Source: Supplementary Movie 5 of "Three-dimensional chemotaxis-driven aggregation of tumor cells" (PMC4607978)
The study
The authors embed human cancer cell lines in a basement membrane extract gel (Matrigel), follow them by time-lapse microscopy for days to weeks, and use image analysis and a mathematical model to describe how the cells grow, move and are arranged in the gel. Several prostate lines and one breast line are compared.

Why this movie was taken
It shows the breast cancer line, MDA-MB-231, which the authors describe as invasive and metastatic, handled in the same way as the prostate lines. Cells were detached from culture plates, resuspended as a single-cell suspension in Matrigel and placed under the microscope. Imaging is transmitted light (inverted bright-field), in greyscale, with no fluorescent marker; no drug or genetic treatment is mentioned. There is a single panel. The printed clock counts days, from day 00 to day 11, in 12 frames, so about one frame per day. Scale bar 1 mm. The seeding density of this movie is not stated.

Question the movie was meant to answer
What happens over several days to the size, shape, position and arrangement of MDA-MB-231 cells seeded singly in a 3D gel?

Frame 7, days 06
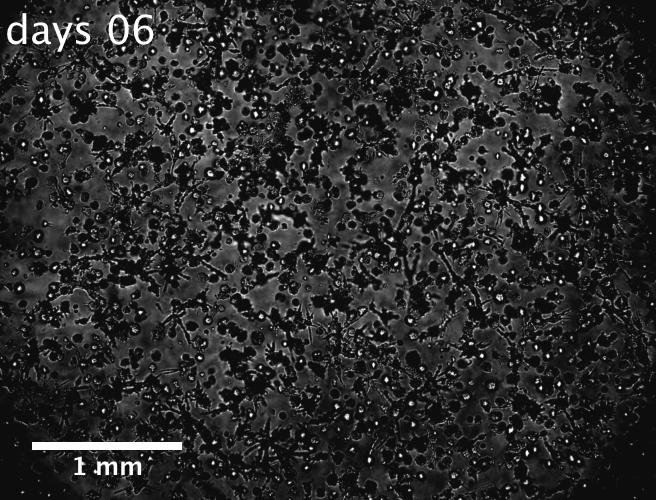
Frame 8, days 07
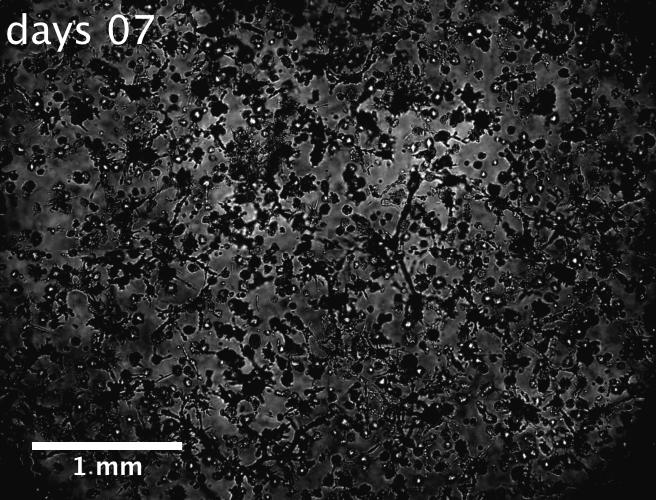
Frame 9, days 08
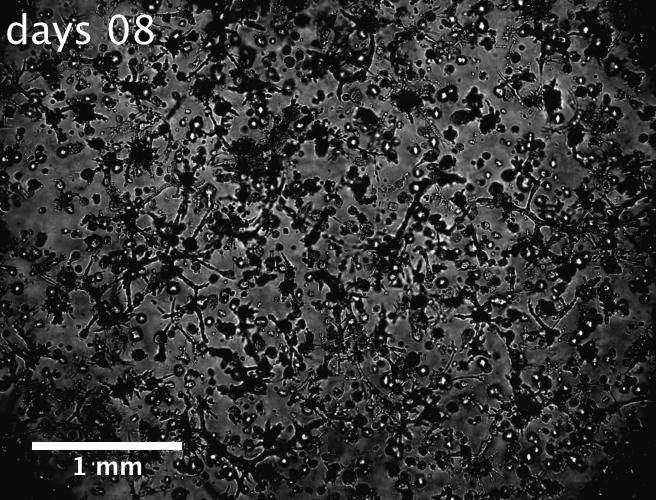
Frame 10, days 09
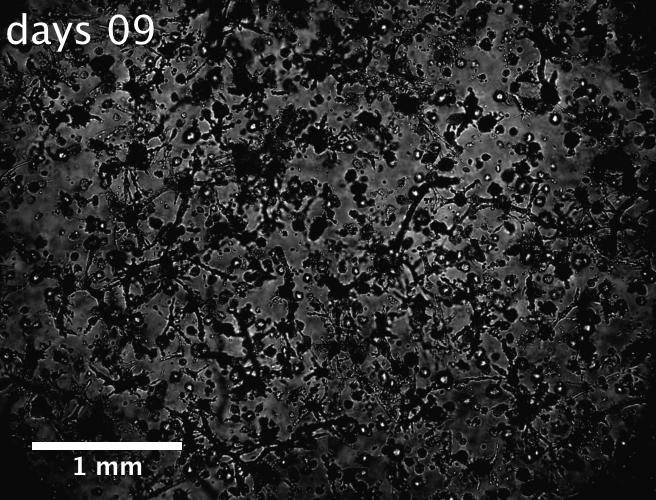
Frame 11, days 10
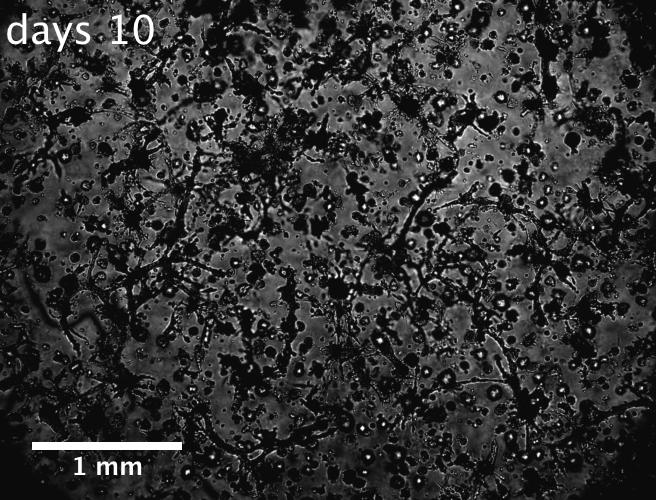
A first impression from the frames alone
Weakly cohesive cells build smooth, thick, multi-day cords out of ragged chains. A strand seen on day 06 becomes a smooth cord by day 07, several cells wide by day 10, and persists to day 11 while other links change. Ragged chains become smooth cords at other sites too. This line is known to have little or no E-cadherin, so a smooth multicellular cord is not the obvious outcome. Inference: cell-matrix tension along an aligned track, another adhesion system, or a tube-like (vasculogenic-mimicry-like) structure could hold it together. Bright-field cannot tell a solid cord from a hollow tube or a matrix bundle coated with cells.

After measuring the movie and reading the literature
Breast cancer cells form a lasting cord in gel
In one movie of breast cancer cells in a soft gel, a line of joined cells and clumps about 0.6 mm long forms by day 5-7 and stays in place to day 11, much like the cell cables already described for tumour cells in such gels.

What holds these cells together, and whether the structure is solid, hollow or under tension, cannot be tested in this bright-field movie. The claim is also narrow: one clear cord in one movie of this line.

MDA-MB-231 cells seeded singly stay round until about day 3, then put out processes and join into ragged clumps from day 4-5. One link, right of mid-field, is already a beaded chain on day 5, a day earlier than reported. By day 7 it is a straight dark strand above a central clump, and it is seen in all 7 frames from day 5 to 11. No fold or fibre lies there on days 0-3.

Thickening and smoothing are weaker than the first reader thought. From day 5 to day 10 the width gains 7, 5 or 1 um depending on the brightness threshold; the edge becomes smoother at two thresholds and not at the third. The large day-11 width includes a touching clump. The other two sites exist but are ragged and grow by merging clumps. Persistence is firmer: length is about 0.62-0.63 mm on days 9-11, with an uncertainty near 50 um, and the upper corner opens from about 40 to 15-20 degrees between days 9 and 10.

The biology is less surprising than proposed. Tumorigenic breast lines in Matrigel grow for about 100 hours and then form thick cellular cables between aggregates (PMC4366230). MDA-MB-231 aggregate and coalesce in Matrigel (PMC6590889) and form tube-like structures on it (PMC7823537). Scarce E-cadherin therefore does not predict absence of such structures. The source paper's Fig. SI2C presents this line as aggregating; strands are visible at 9 and 12 days, but the arrows mark clusters and cords are not described. In its other movies, PC3 clusters show thin bridges at about 68-80 h, and sampled frames of DU145 and LNCaP show no cord.

The small remainder is that described cables contract within a day or two, whereas this one did not measurably shorten over days 9-11. An anchored cable under balanced pull, or simple movement of the far clump, could explain the straightening; both are inference. I judge it a known kind of cable, about 70% likely, with clump merging, overlap in projection and a tube-like cord as rivals.

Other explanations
1. Ordinary growth and merging of touching clusters in a line, no dedicated cable (about 10% for the main cord; more likely for the two ragged sites). For: lower-middle chain grows by clump merging; day-11 width jump is an abutting clump. Against: a narrow, long strand with bright edges on days 7-10.
2. Projection or focus effect, separate cells at different depths (about 8%). For: single plane, dense field, changing light and focus. Against: continuous dark core at one site on days 7-11.
3. Vasculogenic-mimicry-like cord or tube (about 8%). For: MDA-MB-231 form tube-like structures on Matrigel (PMC7823537). Against: those cells are plated on top of gel; a lumen is untestable here.
4. Gel fold or fibre coated with cells (about 4%). For: dark out-of-focus fibres drift through this and other movies. Against: nothing at the site on days 0-3; a cell-bearing chain comes first.

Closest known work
Nearest: PMC4366230 (opened). Tumorigenic breast lines in Matrigel; probe cells form a thick multicellular cable between aggregates after a long clonal phase. Same: gel, lag, cellular link. Differs: cables contract within about 20-40 h; MDA-MB-231 was not found by text search. Left as new: only that one cord did not shorten while visible for days.
PMC6590889 (opened): MDA-MB-231 aggregate and coalesce in Matrigel over 192 h; the passages read do not describe cords.
PMC5338862 (opened): melanoma cells form contracting cables, restating the breast result; normal melanocytes make end-to-end cables without coalescing.
PMC7823537 (opened): MDA-MB-231 form tube-like structures when plated on Matrigel; 'mosaic cords' need HUVEC.
PMC13768457 (opened): MDA-MB-231 spheroids consolidate transient protrusions into persistent multicellular branches and pull matrix inward; one spheroid, collagen-containing matrix.
PMC4484441 (abstract only): MDA-MB-231 channels in Matrigel.

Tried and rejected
Steady thickening and smoothing: present at low and middle thresholds, almost absent at the high one, so withdrawn as a firm claim. Exposure control with round objects: too few and too variable. Automatic cord counts: dominated by dark corners, then by fibres and ring edges, not used to compare lines. First width trace jumped off the cord on day 8; redone. The first length trace gave 463 um on day 7, but that frame lacks the upper arm, so it is not compared. Pre-existing fibre on days 0-4: not seen. Contraction: not seen, though endpoints are hand-placed. Searches on force-mediated line patterning and E-cadherin-negative cords gave no closer match.

